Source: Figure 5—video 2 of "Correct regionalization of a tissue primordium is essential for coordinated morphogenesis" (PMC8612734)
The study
The authors use live imaging, cell segmentation and tracking in Drosophila embryos to study how the salivary gland tube forms from the placode, a flat, roughly circular patch of epithelium. They compare normal embryos with embryos in which transcription factors or signalling are altered.

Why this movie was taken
It follows the transcription factor Forkhead (Fkh) in a living embryo that is not mutant for it. Green is Fkh-GFP, a genomic reporter of Fkh protein under its own control; magenta is Ubi-RFP-CAAX, which marks cell membranes. The caption gives the genotype as UbiRFP, Fkh-GFP; a table of live-imaging genotypes also lists wgGal4, UAS-palmYFP with these, so the exact genotype is unsure. It is a single merged confocal view; figure panels in the paper have anterior left and dorsal up, probably also here. The clock (min:s) runs from -76:41 to 32:06; zero is the frame just before the first sign of invagination. Scale bar 20 µm.

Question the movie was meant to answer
Where and when is Fkh protein present in the placode, and does its distribution or level change over time?

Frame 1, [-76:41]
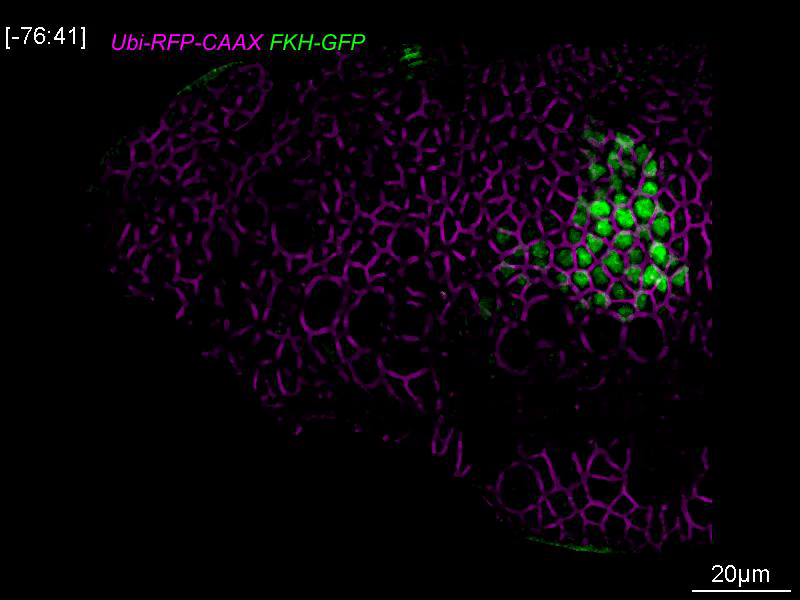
The salivary gland placode is a patch of ventral ectoderm in the embryo's posterior head region, one on each side of the midline. From other work, the Hox protein Scr switches on *fkh* here, and Fkh, a FoxA-family transcription factor, is needed for the cells to constrict apically and invaginate. The placode does not divide as it turns into a tube. Cells fold in first at a pit in its dorsal-posterior corner, and the rest follow over time. The question is whether Fkh protein is uniform or itself patterned in space and time ahead of that sequence.

More than an hour before invagination, the placode cells have already made Fkh. Fkh-GFP fills rounded, nucleus-sized areas inside the membrane outlines of a compact group of cells, while most surrounding ectoderm shows none. Levels are already uneven: the central and posterior cells are brightest, and those at the anterior edge are fainter. That fits expression starting posteriorly, though nuclear depth or tissue curvature could contribute, and palmYFP, if present, could add membrane signal. The Fkh-positive cells form a flat mosaic with no pit or cluster of constricted apices. Large round cells outside the patch, toward the ventral side and the head, are probably in mitosis.

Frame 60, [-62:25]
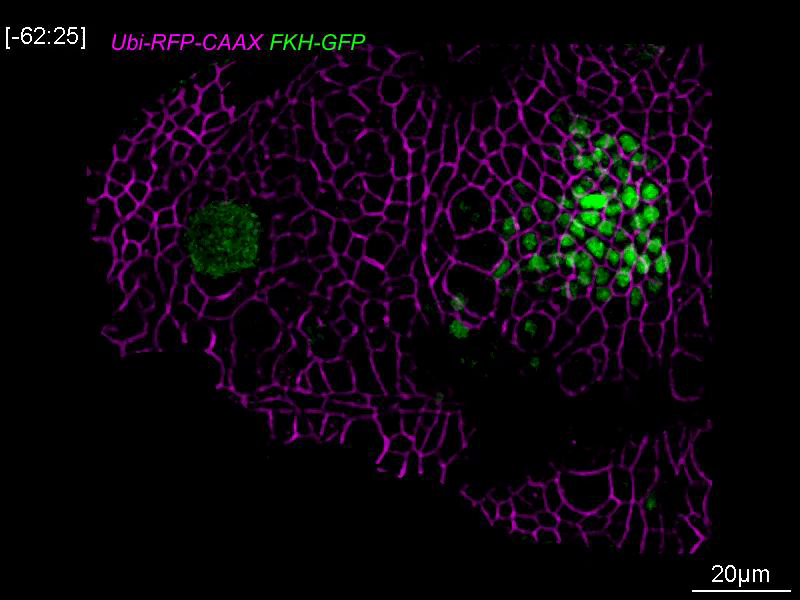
The placode keeps its Fkh pattern over these 14 minutes and shows no sign of folding. Central and posterior nuclei remain brightest and the anterior arm fainter. Slightly more nuclei are visible along the anterior edge, but an improved focal plane could account for that, so it is not firm evidence of spreading expression. One central nucleus becomes markedly brighter than its neighbours and stays so, showing that levels also vary from cell to cell.

The surrounding ectoderm is proliferating: large round cells ventral to the placode give way to narrower ones, and other cells now round up anterior to it, supporting the earlier mitosis reading. Ventral and anterior to the patch, a few small, compact Fkh-GFP spots appear, some in rounded cells. These may be weakly expressing cells whose Fkh stays on condensed chromosomes, as known for mammalian FoxA1, but dying cells or debris could look similar. The speckled disc over the head is far larger than a nucleus and shifts relative to the tissue, so it is probably not Fkh expression.

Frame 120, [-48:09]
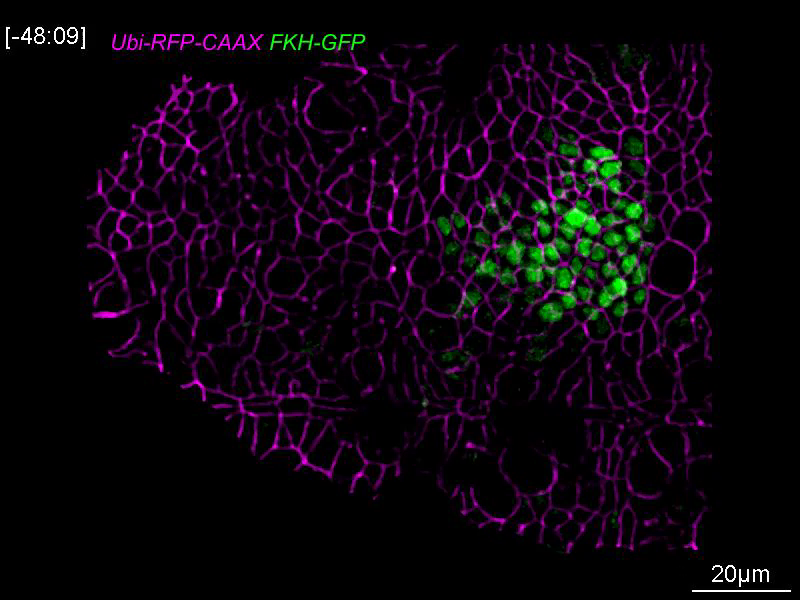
Fkh-expressing cells are being added at the placode's anterior edge, partly by division. A large round cell there, with only faint Fkh-GFP at -62 min, holds two compact Fkh-positive nuclei by -59 min and is split by a new membrane at -57 min. Its ventral neighbour, dark when rounded, is cleaving at -57 min and has an Fkh-positive nucleus on each side of a bright new membrane by -55 min. This supports reading at least some of the faint rounded cells as mitotic Fkh-expressing cells rather than debris. The placode's margin, at least, is still finishing its divisions before invagination.

Nuclear Fkh-GFP returns within about two to four minutes, probably too fast for new synthesis and GFP maturation. The daughters therefore probably inherit Fkh that was dispersed, or out of the section, while the mother was rounded. The anterior arm now holds more nuclei, making the earlier hint of anterior spread firmer, but they are on average no brighter than before. Central and posterior cells still lead; the very bright central nucleus persists, and another stands out at the ventral-posterior edge. Ventral cells stay faint. No apical cluster or pit has formed, so patterned Fkh still precedes visible folding.

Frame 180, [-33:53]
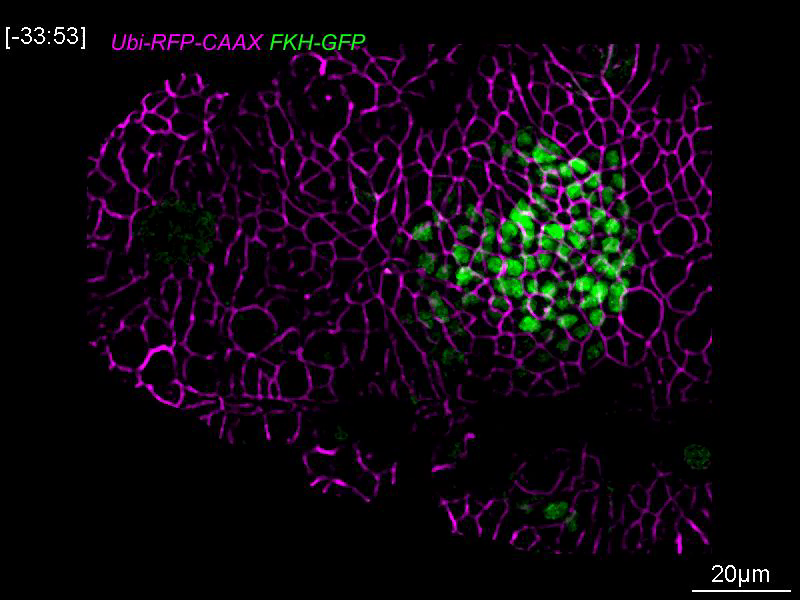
Fkh is now accumulating across more of the placode, so its posterior bias weakens in extent but not in level. About 65 nuclei are Fkh-positive, against about 50 at -48 min, yet those in the anterior third still average roughly 0.6 of the brightness of those in the posterior third. The anterior arm fills with moderately bright nuclei, and a fainter group appears and persists at the anterior-ventral margin. Division feeds that group: a rounded cell with only specks of Fkh-GFP at -46 min holds two compact Fkh-positive nuclei by -45 min, separated by a bright new membrane at -43 min. Other cells there are probably later-starting ones building up protein, though changing nuclear depth could add to it. Ventral edge cells remain low.

Central cells still differ from one another: the long-lasting bright nucleus is joined by an equally bright anterior neighbour, so it is no longer exceptional. Across the ventral furrow, two adjacent nuclei gain clear Fkh-GFP from about -41 min. They probably belong to the opposite placode, seen near its edge.

A few small cell outlines in the dorsal-central region lack nuclear signal, probably because the section passes above their nuclei. They do not form a lasting cluster or pit, so Fkh is still spreading ahead of visible folding.

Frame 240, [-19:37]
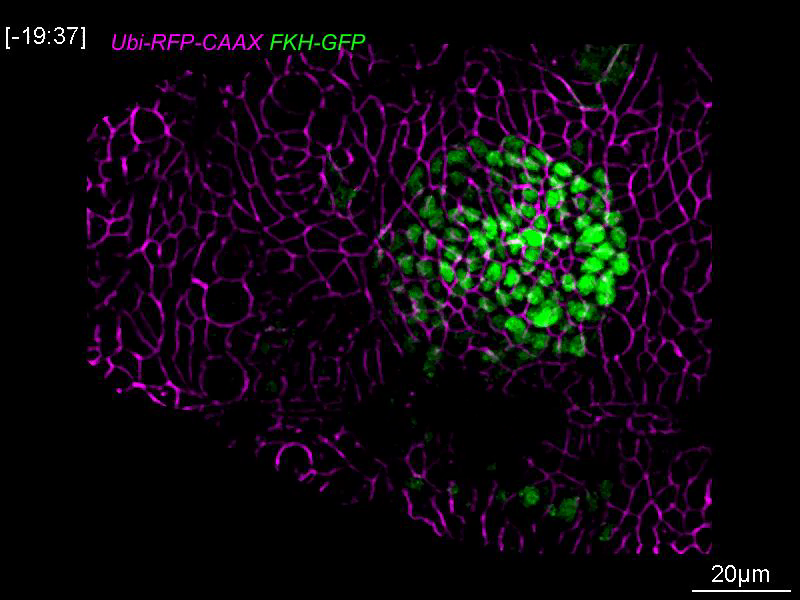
Fkh accumulation has now closed the gap at the placode's anterior-dorsal corner, turning an uneven patch into a nearly circular field. Cells there carry only traces of Fkh-GFP at about -30 min. By -27 to -23 min several show elongated, Fkh-positive nuclei, and now a continuous arc of them joins the anterior arm to the dorsal edge. Since these cells line an area already visible as Fkh-poor epithelium, most probably switched on *fkh* late rather than moved in, though nuclear depth may add to the change. Ventral-edge cells also gain signal. Posterior and some central cells remain brightest, so the field is filled but still graded.

The large round cell just behind the placode loses its mitotic shape and shows no nuclear Fkh afterwards, so the posterior limit of expression stays sharp. Across the ventral furrow, several more nuclei gain Fkh, strengthening the opposite-placode reading.

Dorsal-central cells show small, crowded outlines, possibly early apical narrowing, but section depth could mimic this and no pit is visible.

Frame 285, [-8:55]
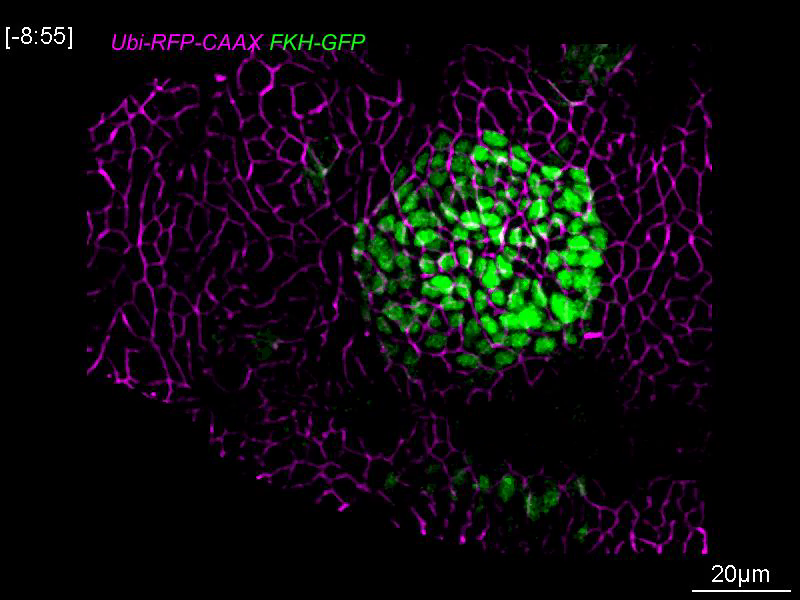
Fkh now fills nearly the whole placode, but it remains strongly graded. Nuclei along the anterior and anterior-dorsal margins, faint at -20 min, look fuller over several minutes, and ventral-edge nuclei also strengthen. The anterior third still averages only about half the brightness of the posterior third, where some 40% of nuclei have reached the top of the display range, so the true gradient is probably steeper. Membranes and background outside the placode do not brighten, so the posterior rise is not a general change in image brightness. The whole patch shifts about 5 µm anteriorly, so its leading edge does not by itself show recruitment of new cells. Opposite-placode nuclei now form a short row.

Just posterior to the centre, cells keep a cluster of crowded outlines with little nuclear Fkh between them. This hints at early apical narrowing, with nuclei probably lying deeper, rather than loss of Fkh. The outlines are not yet clearly smaller on average than anterior ones, a section passing closer to the apical surface could contribute, and no pit is visible.

A round, Fkh-negative cell at the ventral-posterior border gives way to a short, bright membrane, probably a new division boundary. Proliferation therefore continues right beside the placode, whose posterior Fkh limit stays sharp.

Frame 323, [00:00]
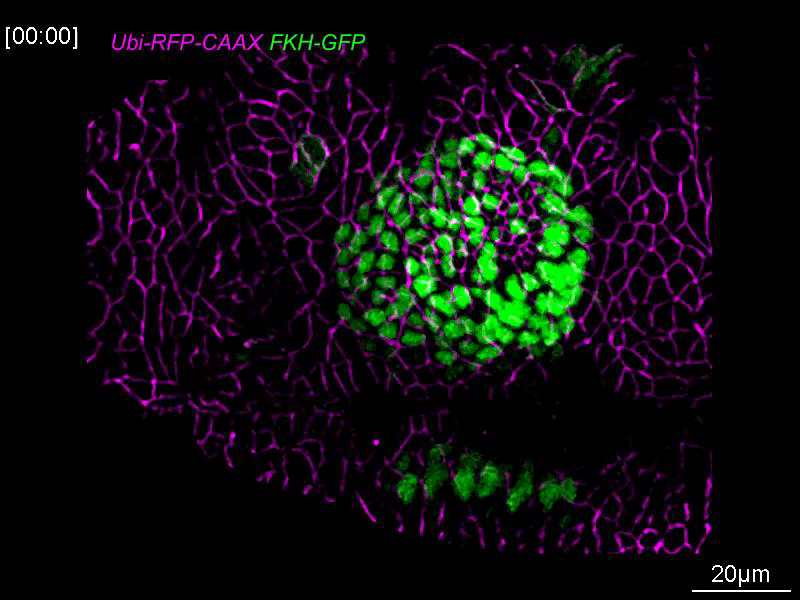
The placode is now preparing to fold: cells in its dorsal-posterior part are narrowing their apices while Fkh stays high around them. The earlier loose cluster of small outlines becomes clearer from about -5 min and spreads dorsally into a coherent patch by time zero. Outlines there shrink from about 8 to 6-7 µm² while anterior ones stay near 9, and their position, where the pit is known to form, favours real apical constriction over a sectioning effect. In other work, apical-medial actomyosin drives this narrowing, and nuclei move basally as cells become wedge-shaped. That probably explains why Fkh-GFP is sparse within the patch, rather than loss of the protein. No open pit is visible, as expected from the clock's definition of zero.

Anterior nuclei are nearly all Fkh-positive and have brightened since -9 min, but remain dimmer than the posterior and ventral-posterior rim, so the field is filled yet graded. Constriction is far more local than Fkh, which suggests that Fkh presence alone does not set where folding starts.

In the opposite placode, the row of Fkh-positive nuclei becomes fuller, through accumulation or because more tissue enters view. In the head ectoderm anterior to the placode, two adjacent cells carry signal on their membranes and more weakly inside, not as a nucleus. They probably express palmYFP from wgGal4, so this is not evidence of Fkh outside the placode.

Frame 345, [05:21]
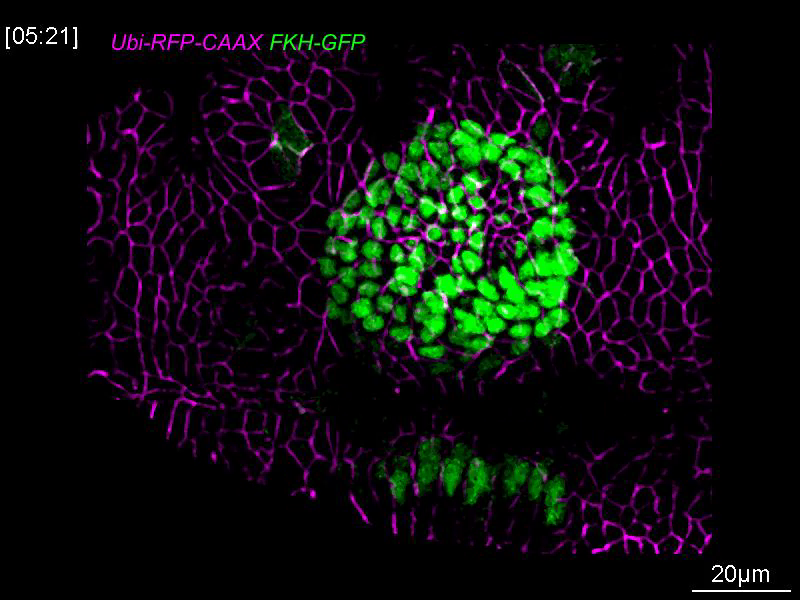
The dorsal-posterior cells are probably starting to sink inward, although no open lumen shows yet. They remain crowded with narrow outlines and little nuclear Fkh, while nuclei immediately anterior to them become clearer over these five minutes, some as small discs ringed by membrane. If the section now cuts neighbours at nuclear level but still cuts pit cells through their narrow apical ends, those apices must lie lower, as expected of a shallow dip. Surface curvature could contribute.

Fkh stays high as folding begins, with no sign of being switched off. Anterior nuclei look fuller and are about 15% brighter than at time zero, though a deeper section could exaggerate this. The posterior and ventral-posterior rim still leads, but nearly half of the posterior nuclei are at the top of the display range, so the frames cannot tell whether the gradient is flattening. The patch drifts slightly anteriorly as a whole, and its posterior limit stays sharp apart from one weakly positive nucleus just beyond its dorsal-posterior edge.

In the opposite placode, several nuclei vanish at about 2 min and return by 3.5 min, too fast for protein turnover. Changes in that row therefore partly reflect what lies in view, and are weak evidence of accumulation.

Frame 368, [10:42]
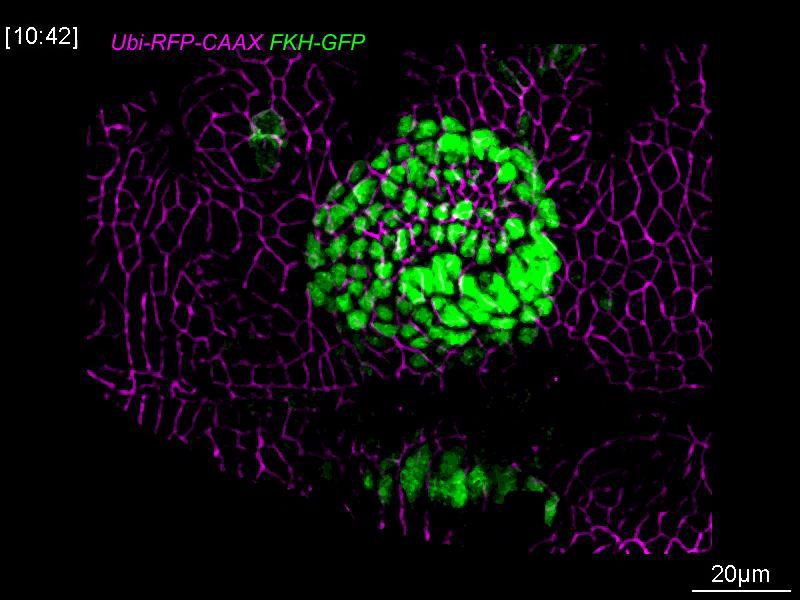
The dorsal-posterior cells remain apically narrowed, consistent with early inward bending, but no open lumen is visible. Their small outlines still crowd together, at about 5 µm² against 9 µm² anteriorly. More Fkh-positive nuclei now show in the ventral part of this area, several elongated toward it, leaving the most nucleus-poor region slightly further dorsal. Cells there are probably tilting or becoming wedge-shaped as their neighbours constrict, so their nuclei meet the section differently. A deeper or shifted section could also reveal these nuclei, so this is not evidence that they newly switched on *fkh*.

Fkh stays high through early folding. Posterior and ventral-posterior nuclei appear increasingly bright and packed until some merge, while anterior nuclei remain distinct and dimmer, so a posterior bias persists. Crowding, overlap and signal saturation prevent a firm claim that protein rises there. The posterior limit remains sharp as the placode drifts further anteriorly as a whole.

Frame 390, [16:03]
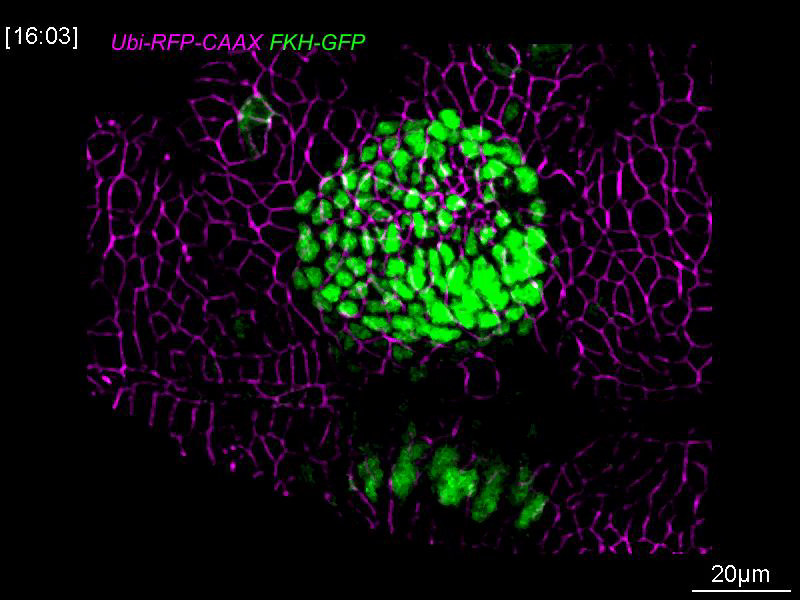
The placode keeps bending around its dorsal-posterior pit region, and Fkh stays high as it does. Narrow apices remain crowded there without an open lumen. By about 14 min the nearly continuous rim of Fkh-positive nuclei behind them has loosened, leaving a gap that lacks both nuclei and clear membranes. Since both markers are missing and the remaining rim nuclei stay bright, this tissue has probably tilted or dipped out of the section rather than lost Fkh.

Ventral to the pit, some of the merged bright nuclei now resolve into elongated ones pointing toward it, as expected if their cells are being stretched or wedged toward the constricting apices; a changed section could help separate them. Anterior nuclei look fuller and more evenly bright, but the posterior-ventral group still leads, so Fkh is widespread yet graded.

Beyond the ventral margin, a Fkh-negative cell appears as a large round outline, probably entering mitosis, while no placode cell visibly divides.

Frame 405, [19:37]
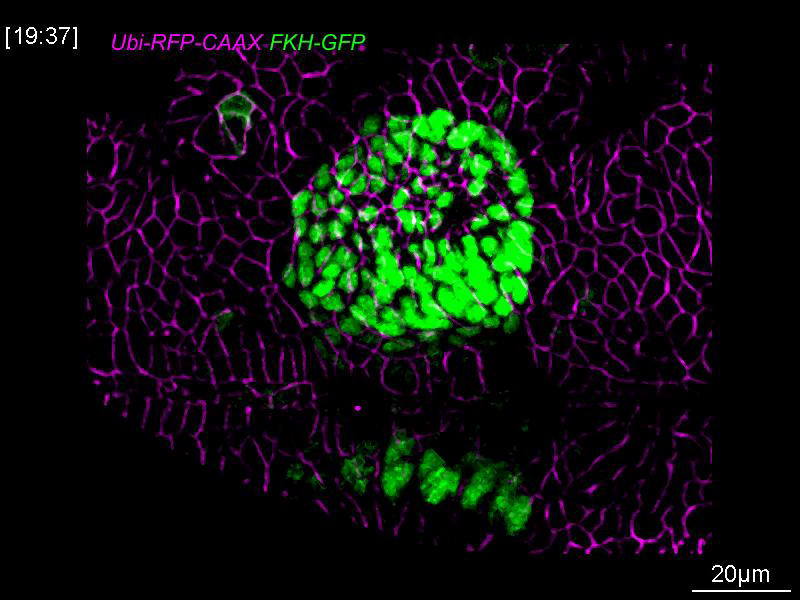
The placode is probably deepening its dorsal-posterior dip, with Fkh kept high in the cells around it. The area lacking both nuclei and clear membranes now lies inside the patch, just posterior to the crowded narrow apices, and Fkh-positive nuclei form a nearly continuous rim behind it. Rim tissue has therefore not been lost from view for good, so the gap I noted there at 14–16 min was partly a shift in what the section caught. The persistent dark area could be tissue bent out of the section or an early pit, but no membrane-lined lumen is clear.

Ventral to it, bright nuclei are more elongated and converge on the dip, strengthening the idea that their cells are wedged or stretched toward the constricting apices, though a deeper section could exaggerate this. Anterior nuclei remain dimmer, so the graded Fkh pattern holds without evident decline.

Beyond the ventral margin, a second Fkh-negative cell rounds up beside the first, probably for mitosis; neither has visibly divided.

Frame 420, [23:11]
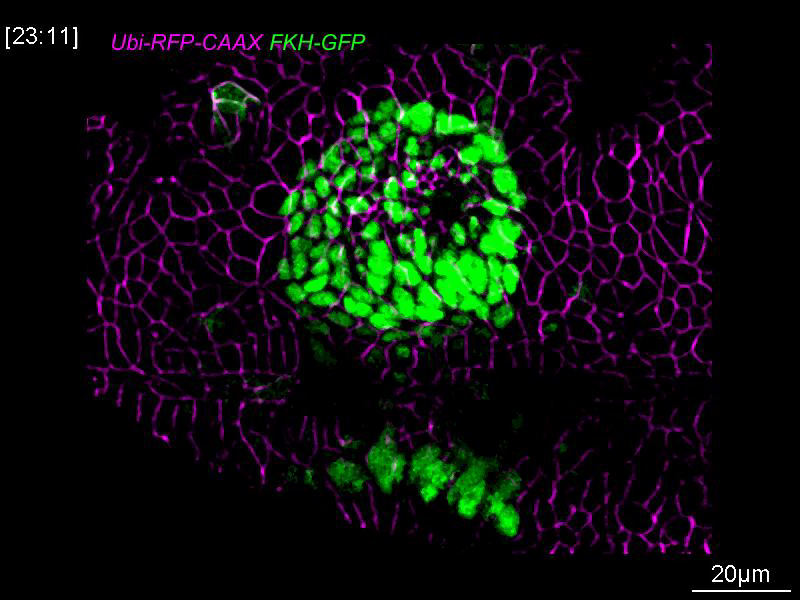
The placode's dorsal-posterior dip is becoming a distinct pit. The area without nuclei or membranes enlarges steadily and rounds up between 19:37 and 23:11, with the smallest, most crowded apices clustered along its anterior-dorsal side. Growth in one place makes a passing change of section less likely, and tissue bending below the imaged layer is the probable cause. The dark area may combine a lumen opening with tissue out of view, as no continuous membrane lining shows.

Surrounding nuclei now ring the pit, and ventral ones still point toward it, consistent with wedging around a deepening fold. Fkh stays high in this ring, and anterior nuclei remain dimmer, so invagination proceeds without visible loss of Fkh or of its posterior bias.

Beyond the ventral margin, the two rounded outlines give way to narrower cells, with small, faint Fkh-GFP spots where the first cell was. It may have divided, and my "Fkh-negative" label was probably too strict: weak Fkh could extend into this row.

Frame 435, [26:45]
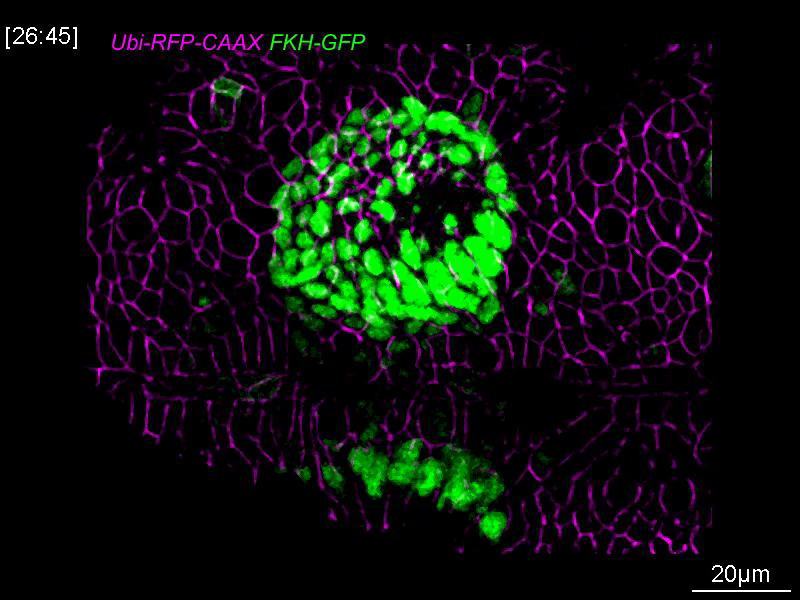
The placode's pit is widening as more cells bend inward. The region lacking nuclei and membranes more than doubles in these 3.5 minutes, from about 55 to 130 µm², growing over both halves of the interval. It extends most toward the anterior and less toward the ventral and posterior sides, and growth at one site makes steady invagination more likely than a change of section. One small Fkh-positive body stays near its ventral lip, perhaps the tip of a nucleus in a steeply tilted cell, though a cell fragment is possible. Posterior-ventral nuclei are now distinctly elongated and point into the pit, strengthening the wedging idea.

Small, crowded outlines now also lie further anterior, between Fkh-positive nuclei. Apical constriction may be spreading outward from the pit, as reported in other work, but a tilted section could expose narrow apices too.

Fkh stays high around the pit and dimmer anteriorly, with no sign of decline. At the ventral margin, a large round cell at 24:58 carries faint Fkh-GFP, supporting weak Fkh in this row, possibly in a dividing cell.

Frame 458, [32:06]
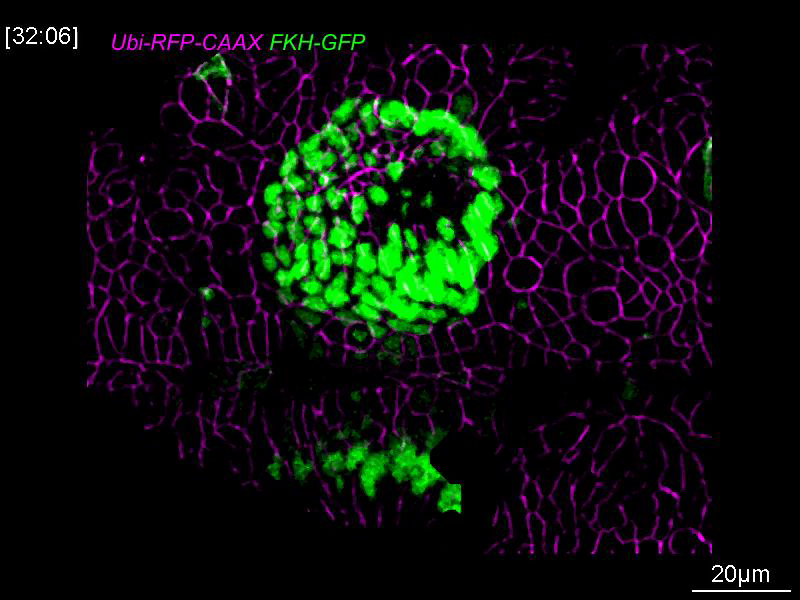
The placode keeps its pit open while the tissue around it reorganises, and Fkh stays high. The area without nuclei or membranes moves anteriorly with the whole patch, grows from about 130 to 165 µm² by 28:32 and then stops enlarging, so the earlier widening has slowed, at least in this section. Two or three small Fkh-positive bodies now persist inside it. That favours nuclei of steeply tilted cells reaching the section, though fragments remain possible. Along its anterior-dorsal side, the crowded narrow outlines persist and some membranes line up into a continuous arc by 32:06. This is probably a row of aligned cell borders or a fold lip; actomyosin is not labelled here.

Anterior nuclei are bright and distinct, approaching the top of the display range, yet the posterior-ventral ones still lead. Over the whole movie, Fkh therefore starts with a central and posterior bias, fills the placode before folding and keeps rising in anterior cells as invagination proceeds, without visible decline.

At the ventral margin, another rounded cell holds a compact, faint Fkh-GFP spot, fitting weak Fkh there. The opposite placode's loss of posterior nuclei is an image-edge cut-off, not Fkh loss.

